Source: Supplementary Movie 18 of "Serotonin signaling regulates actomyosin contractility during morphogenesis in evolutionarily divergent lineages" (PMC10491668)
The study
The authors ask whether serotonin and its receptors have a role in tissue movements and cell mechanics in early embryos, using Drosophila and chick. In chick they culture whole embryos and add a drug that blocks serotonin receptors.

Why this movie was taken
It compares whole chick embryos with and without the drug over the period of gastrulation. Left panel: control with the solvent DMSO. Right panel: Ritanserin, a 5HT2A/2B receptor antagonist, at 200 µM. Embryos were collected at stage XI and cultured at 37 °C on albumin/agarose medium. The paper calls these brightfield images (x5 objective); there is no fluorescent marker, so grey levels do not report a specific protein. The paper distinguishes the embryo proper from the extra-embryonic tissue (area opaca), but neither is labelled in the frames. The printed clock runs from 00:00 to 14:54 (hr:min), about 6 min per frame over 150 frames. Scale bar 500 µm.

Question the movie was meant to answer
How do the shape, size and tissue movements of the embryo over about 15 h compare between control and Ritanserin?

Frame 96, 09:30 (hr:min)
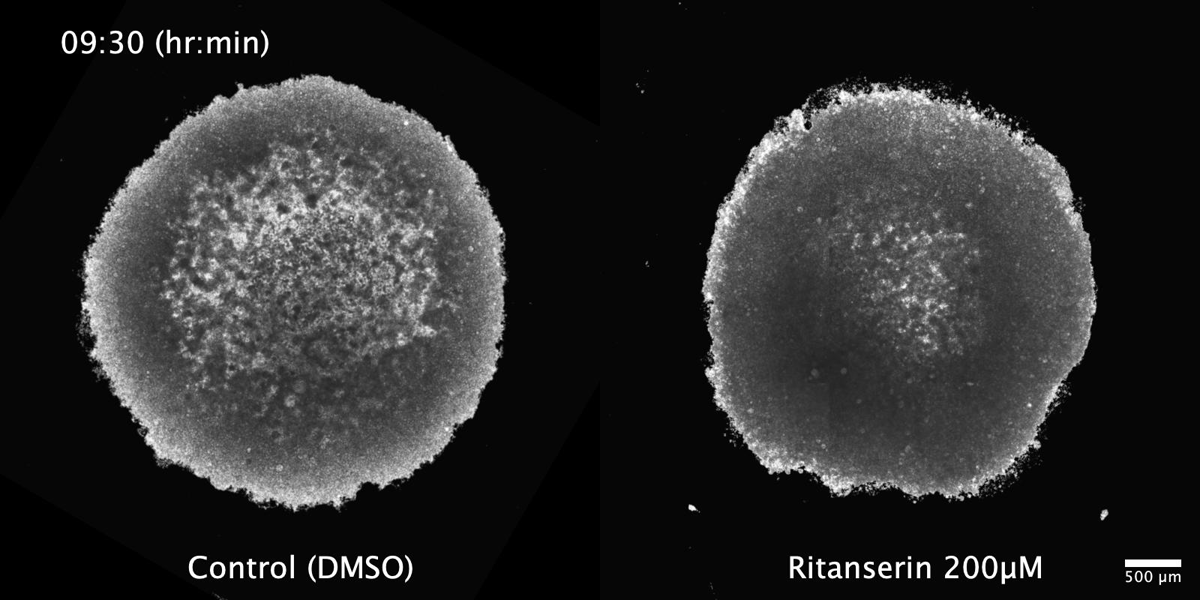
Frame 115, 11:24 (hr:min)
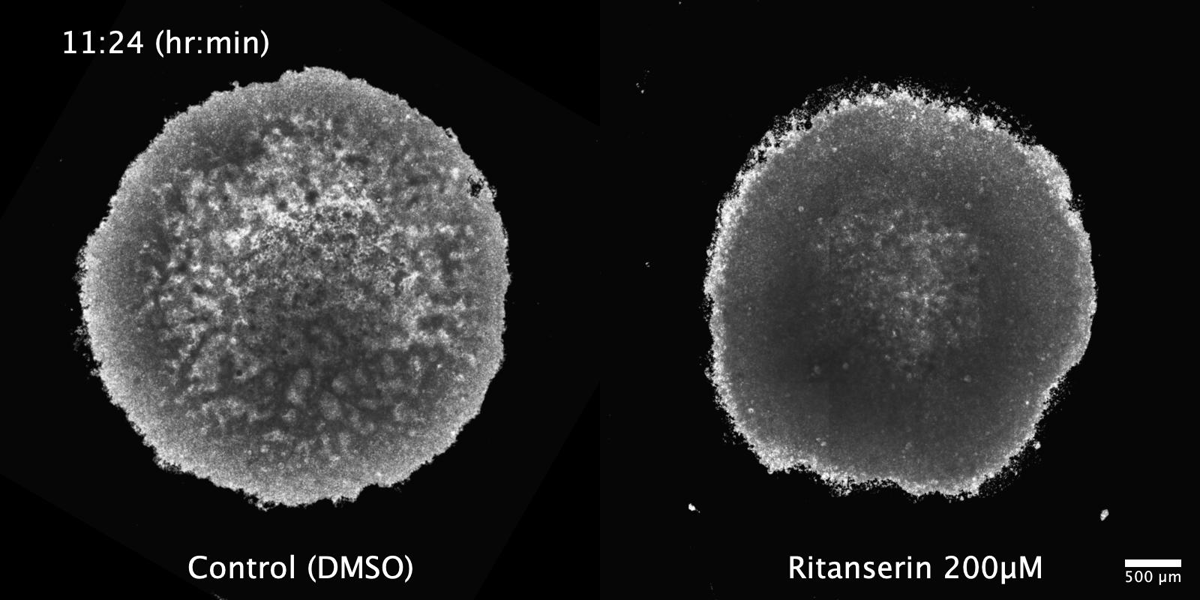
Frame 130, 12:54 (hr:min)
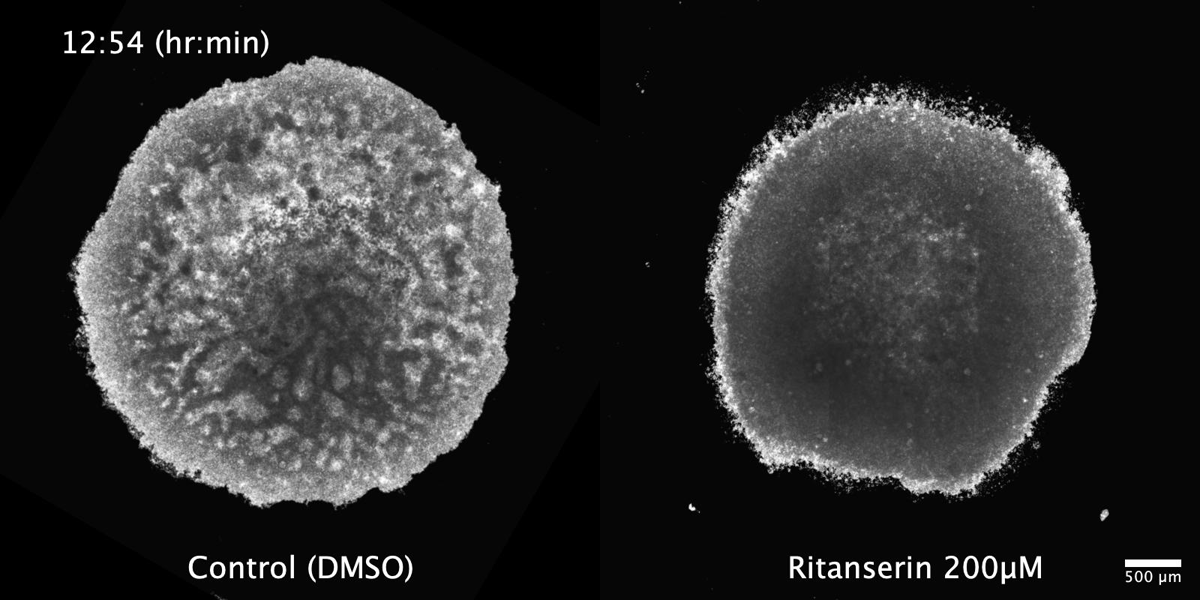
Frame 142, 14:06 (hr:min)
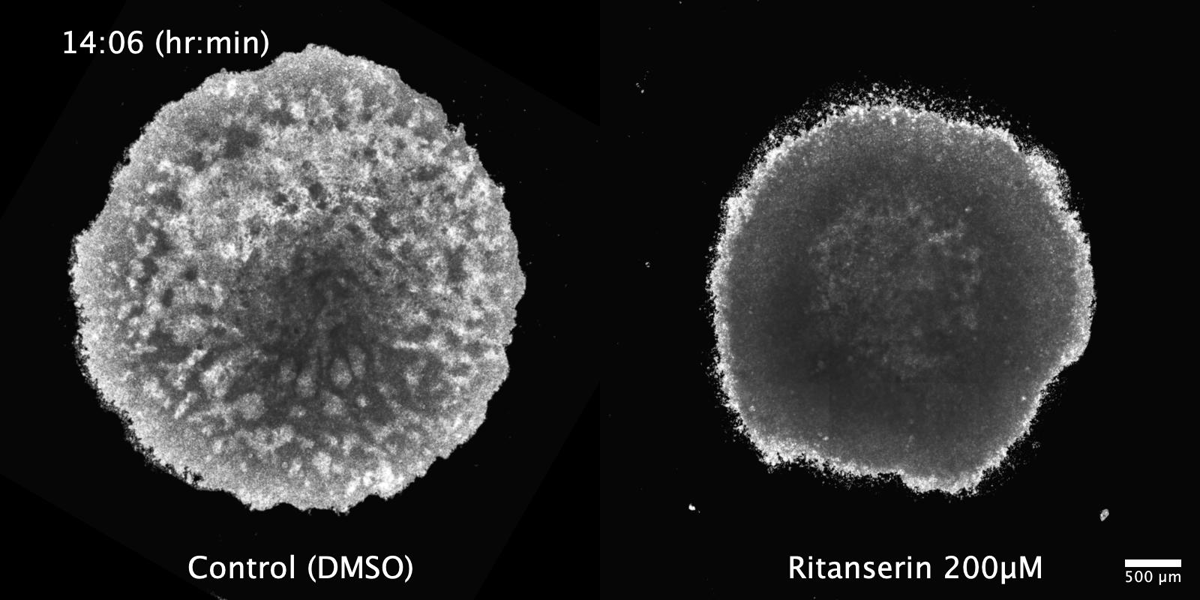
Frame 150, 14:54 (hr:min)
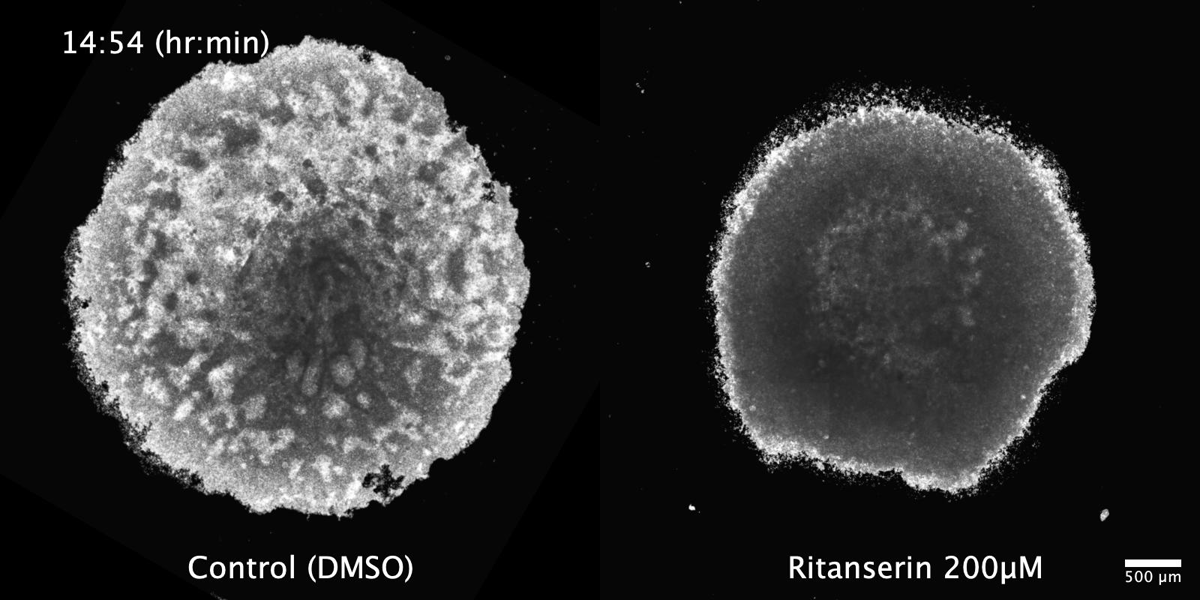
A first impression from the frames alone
The smooth outer zone breaks into regularly spaced islands and gaps, a pattern that nearly reaches the rim and never forms with Ritanserin. Frames: until about 08:30 the control's outer zone is evenly granular. From about 09:00–10:30 discrete islands become visible in place behind the stream. Clumps and gaps then fill nearly the whole disc by 14:54. The treated outer zone stays even. Knowledge: the lower layer and yolky germ wall reorganise at these stages, and blood islands normally form later. Inference: a continuous yolky layer may break up as spreading stretches it (dewetting-like), or cells may aggregate actively. Its onset is close to that of the vortices and precedes the fastest spreading, so it may be a separate mechanical or patterning event lost with the drug. The notes describe clearing and stretching of islands, but not disc-wide patterning.

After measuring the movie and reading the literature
Bright tissue islands spread across chick's outer zone
As a cultured control chick embryo begins gastrulation, its even outer ring becomes mottled with bright, growing islands that appear later the closer they are to the rim; a second control and an embryo on a low dose of the serotonin blocker also become mottled, while the one embryo on the high dose stays even there.

The outer ring of the control embryo changes from even to clumped. Posterior contrast is about 0.06 until frame 86 and 0.166 at the end, while the 200 uM embryo stays below 0.05. Across the movies, 2 of 2 controls and 1 of 1 embryos at 50 uM become patterned, and 0 of 1 at 200 uM does in its outer zone.

Which layer clumps, and why the 200 uM embryo does not, is untested: there is no marker, no optical section and no second 200 uM embryo.

The most useful new detail comes from one embryo only. Following the tissue, posterior patterning reaches 625 um from the rim at frame 85 and 179 um at frame 127, about 105 um per hour. Other sectors broadly agree, though the left is flat over part of its range and the posterior 804 um bin patterns later, at frame 103. Patterning therefore starts mid-ring, not as a clean wave from the centre. Emergence from an even layer is clear only posteriorly (correlation with the later pattern 0.09 at frame 73, 0.84 at 109); elsewhere the pattern was already partly present at frame 73 (0.41-0.54).

Two parts of the first description fail. Spacing is not regular: neighbours are more variable than in filtered noise and there is no second autocorrelation peak, although they are farther apart than random points. And Ritanserin does not simply abolish the pattern, because the 50 uM embryo makes it and the 200 uM embryo gains late clumps around its central zone.

Simple tearing by stretch fits poorly. Islands brighten by 48-80% while gaps shift by only -6 to +8 grey levels, and anterior control tissue begins patterning at a stretch that overlaps that of unpatterned 200 uM tissue. Grey level is not thickness, so tearing is not excluded. A gain or focus step is unlikely at onset, since rim, centre and fine texture do not jump; brightness after frame 130 is less reliable.

The best reading, by inference, is ordinary reorganisation of the deep yolky layer, with the 200 uM embryo arrested or delayed. The delay idea has mixed support: at 50 uM three regions pattern later than control but one earlier. A review describes dispersed yolky endoderm at these stages; the time course and outward order are what remain new. Fig. 6c of the source shows the mottling without comment.

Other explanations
1. Stretch break-up (dewetting) as main cause, about 15%. For: control outer sectors had expanded 1.09-1.19x by frames 85-91; 200 uM tissue peaked at 1.07 and later shrank; both Movie 20 embryos expand and pattern. Against: anterior control reaches onset in its inner bins at frames 67-79, when the sector average is only about 1.05-1.08, overlapping the unpatterned 200 uM anterior at 1.07; gaps change by -6 to +8 grey levels while islands gain 48-80%. Grey level is not calibrated thickness, so not excluded. 2. Active aggregation, yolk uptake or thickening: about half of the best explanation as its mechanism; no cell resolution. 3. Mesoderm arrival/early blood islands, about 8%. For: posterior islands. Against: onset all round the disc, including anteriorly. 4. Focus, lighting or display, about 5%. Against: tissue-fixed growth, steady rim and fine texture through onset, repeat. For: late brightening, lower texture at 150, and display rescaling at Movie 20 frames 1 and (50 uM) 150, which are not used. 5. Specific serotonin-dependent patterning, about 7%. For: 0 of 1 at 200 uM. Against: 1 of 1 at 50 uM; general contraction and edge shedding at 200 uM. Other, about 5%.

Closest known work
Nearest: PMC11785533 (opened), area opaca review. Same: deep yolky germ wall, 'dispersed' endoderm at primitive-streak stages, hypoblast islands in the pellucida. Left as new: the time course, outward order, brightening/enlargement and drug comparison. PMC12578438 (opened): mesoderm meshwork; differs: holes of 12-17 um radius, beside the streak, about HH3-4. PMC12137940 (opened): chick embryonic/extra-embryonic flows; no passage found on deep-layer pattern. Search abstracts only: PMC9490332 (edge cells), PMC3683161 and PMC5882691 (area opaca blood islands/vessels, the latter 40-55 h). Classical histology (e.g. Bellairs 1963, cited in the review) was not available.

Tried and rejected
Regular spacing. Complete loss with drug. Gain or focus step at onset. Simple strain threshold: weakened by overlapping strains, not rejected. A check's island intensities and correlations included bright rim pixels and were replaced by a check. A check gave no output. In the 200 uM embryo, tissue correlations are high early (posterior 0.66 at frame 73) because faint static texture persists; its bins at 179 um also cross threshold at frames 91-109 through edge shedding, and one bin (posterior 357 um, frame 31) crosses without a visible pattern. Movie 20 strain is an approximate sum at fixed positions.

